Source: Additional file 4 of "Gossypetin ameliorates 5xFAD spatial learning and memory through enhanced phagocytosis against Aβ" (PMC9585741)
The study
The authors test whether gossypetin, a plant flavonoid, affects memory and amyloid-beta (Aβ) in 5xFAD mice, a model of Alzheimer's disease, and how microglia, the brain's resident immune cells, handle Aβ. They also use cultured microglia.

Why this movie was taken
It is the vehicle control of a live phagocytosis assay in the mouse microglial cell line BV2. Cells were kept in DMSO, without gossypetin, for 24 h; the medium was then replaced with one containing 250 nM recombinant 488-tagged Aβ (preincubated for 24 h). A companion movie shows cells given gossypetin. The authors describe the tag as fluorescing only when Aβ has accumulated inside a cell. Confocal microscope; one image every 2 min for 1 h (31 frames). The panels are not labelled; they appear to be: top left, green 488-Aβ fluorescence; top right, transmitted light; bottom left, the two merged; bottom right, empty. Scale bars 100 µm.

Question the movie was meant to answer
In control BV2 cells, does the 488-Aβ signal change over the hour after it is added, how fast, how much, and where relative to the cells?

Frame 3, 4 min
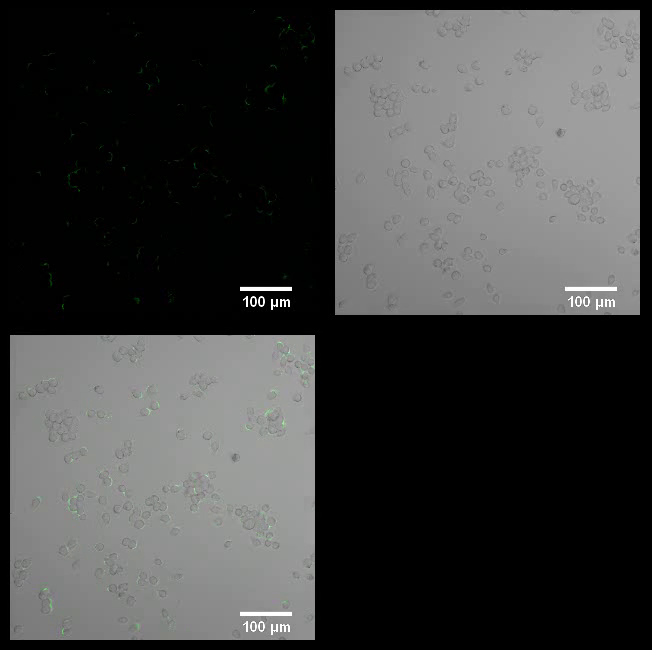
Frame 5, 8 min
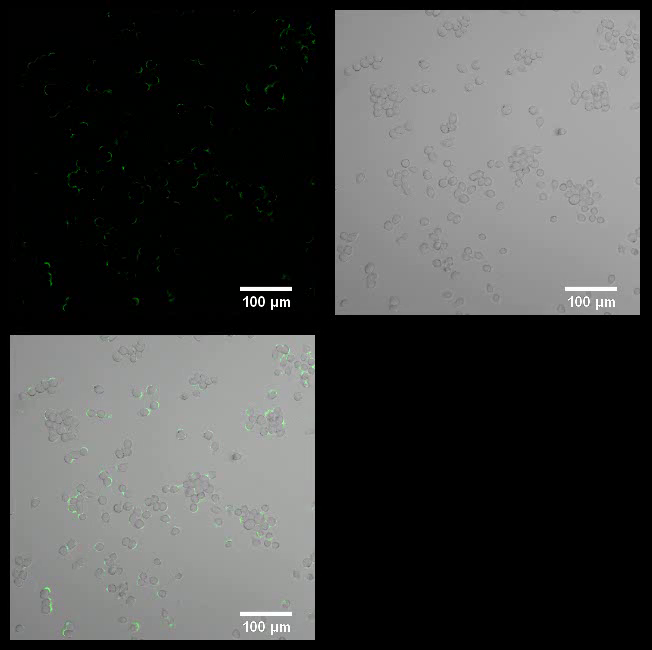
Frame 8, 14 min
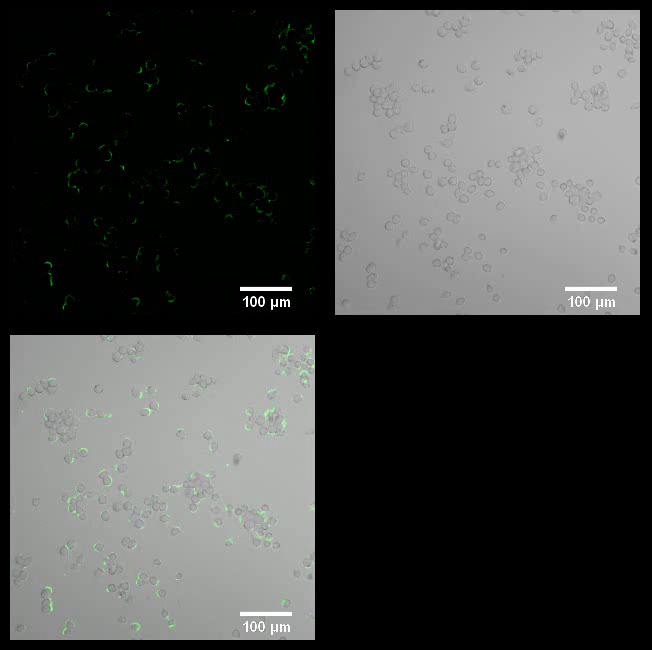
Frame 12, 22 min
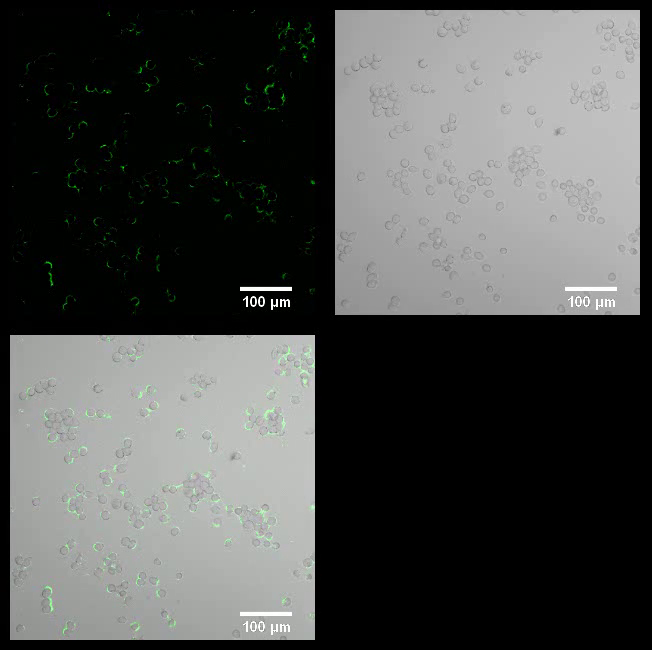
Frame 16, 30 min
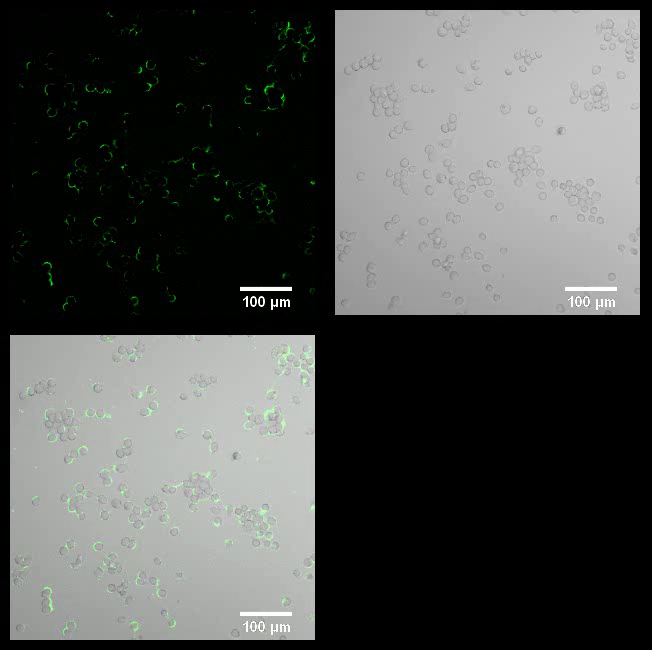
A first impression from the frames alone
Aβ is held as stable partial arcs at the cell margin for most of an hour, without visible inward movement. Seen: 488-Aβ collects in fairly smooth arcs covering part of a cell's edge. Many arcs stay on the same side of the same cell from about 4-8 min to 60 min, brightening until about 30 min and then holding, while cell centres stay dark. Established: endocytosed cargo in other cells usually becomes punctate and moves inward over minutes to tens of minutes. Inference: Aβ may be bound to a stable surface or cortical domain (clustered receptors, adhesive membrane, a sticky aggregate coat), so the assay may largely report capture rather than phagocytosis. Uneven access or a tilted focal section could also make partial arcs.

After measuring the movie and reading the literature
Amyloid brightens at microglia edges, rarely inside
In this control movie, meant to show microglia taking in amyloid, most visible fluorescent amyloid builds up as partial arcs on the edges of rounded cells and usually stays on the same side for the hour, but the movie cannot show whether that amyloid is outside the cells or just beneath their membrane.

The main question, whether this amyloid is outside the cell or just inside its membrane, cannot be answered from these files. There is no quench, membrane dye, z-stack or cold control, and a pixel is about 1.9 um.

What is seen is narrower but solid. Among 24 isolated control BV2 cells kept after checking each fit by eye, 20 had a lit margin at 60 min and 2 of those 20 had clear centre signal. The arcs covered a median 160 degrees. Direction stayed within 45 degrees from 10 to 60 min in 9 of 11 scorable cells, and from 30 to 60 min in 13 of 17. Without any cell fitting, 56 of 64 patches lit at 10 min were still lit in place at 60 min, against 5% by chance, and 54 had brightened. The wider set agrees: 73% of 56 cells kept their side against 25% for shuffled cells.

Several results went against the first reading or mine. Brightening does not stop at 30 min across the field; only the early arcs slow. Arcs widen. They do not favour the free side in 29 one-neighbour cells. A silhouette-depth test showed no edge enrichment, with 26% of signal deeper than 4 px at 60 min; it merges clumps, so I treat it as uninformative, not as support. Over half the fitted radii sat at the lower bound. Synthetic internal spots were missed in 36 of 187 cells.

The gossypetin movie repeats the persistence (73 of 85 patches), but 58 of 173 circles there had centre signal against 22 of 187 in control. Dark centres are therefore a claim about the control field only, and the drug may increase true uptake.

My preferred cause is adhesion of preincubated amyloid to the cell surface, about 0.6 likely. Uptake into vesicles under the membrane is the main rival. The paper says the tag shines only inside cells, and Fig. 4E shows scattered puncta in washed, fixed primary microglia at 1 h, fewer with cytochalasin D. Those are different, spread cells. In PC12 cells cytochalasin D also lowered surface aggregation, so it does not settle location.

The paper counts the fluorescent area as internalised (Fig. S7C legend; figure unavailable) and, in the passages read, does not mention arcs. Surface adhesion of amyloid before uptake in BV2 is already reported, as are aggregates around N2a membranes within 30 min. What remains new is the one-sided, persistent form and a caution: in this live assay, area alone does not separate binding from uptake. Quenching at 60 min with a z-stack would decide it.

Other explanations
(1) Uptake into vesicles just beneath the membrane: for, scattered puncta in fixed primary microglia at 1 h and pixels too coarse to separate the two; against, smooth arcs without clear inward shift in clean cells, lit strands. About 0.28; a mixture is likely. (2) Single-section geometry or per-cell tilt making a fuller coat look partial: for, no z-stack and early shape change, and coverage widens; against, random directions over the field and persistence. About 0.2 as the cause of partial shape; it does not explain margin location. (3) Shielding by neighbours: against, flat profile in 29 one-neighbour control cells; the gossypetin movie is brighter facing the neighbour (0.52 against 0.20, n=21). About 0.05. (4) Seeded growth spreading along the edge: for, late flanks at the highest control intensities (34-36 against 24 min); against, absent at lower intensities and in gossypetin. About 0.1. (5) Stressed or dying cells binding Abeta: rounded morphology allows it, no viability marker. About 0.1. Causes 2-5 are not exclusive with surface binding.

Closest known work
Nearest: PMC11710528 (opened, abstract only): BV2 show Abeta oligomer surface adhesion, internalisation after 2 h, mostly lysosomal by 24 h. Same line and sequence; what is left as new is only the partial, same-side, brightening arc in live BV2 over an hour. PMC7404110 (opened, passages): preincubated HiLyte 488/647 Abeta42 aggregates surround N2a membranes after 20-30 min and increase; neuronal cells, entry and lysis follow. PMC7297742 (opened, passages): Abeta42 starts aggregating at protrusion-rich PC12 surface and aggregates stay at the periphery; cytochalasin D reduces surface aggregation, so it is not proof of internalisation; 16-20 uM over many hours. PMC3981768 (opened, passages): scavenger receptor A promotes Abeta uptake, with BV-2 binding assays; no live arcs in passages read. PMC3162019 (not opened; search opening only): single oligomers bind and grow on live cells.

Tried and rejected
Silhouette-depth test: no edge enrichment, clumps merged, uninformative. Circle radius fit: 120 of 205 at the lower bound, so all-circle radii and ring counts are demoted below the clean set. First neighbour test contaminated, redone. First tracker rounded away slow motion, replaced with a shift-controlled one. Resultant lengths above 1 not used. Spreading along the margin not robust. The claim that the drug comparison mainly measures capture is withdrawn to a possibility. Ten searches used; those for microglial arcs or caps found no direct match.

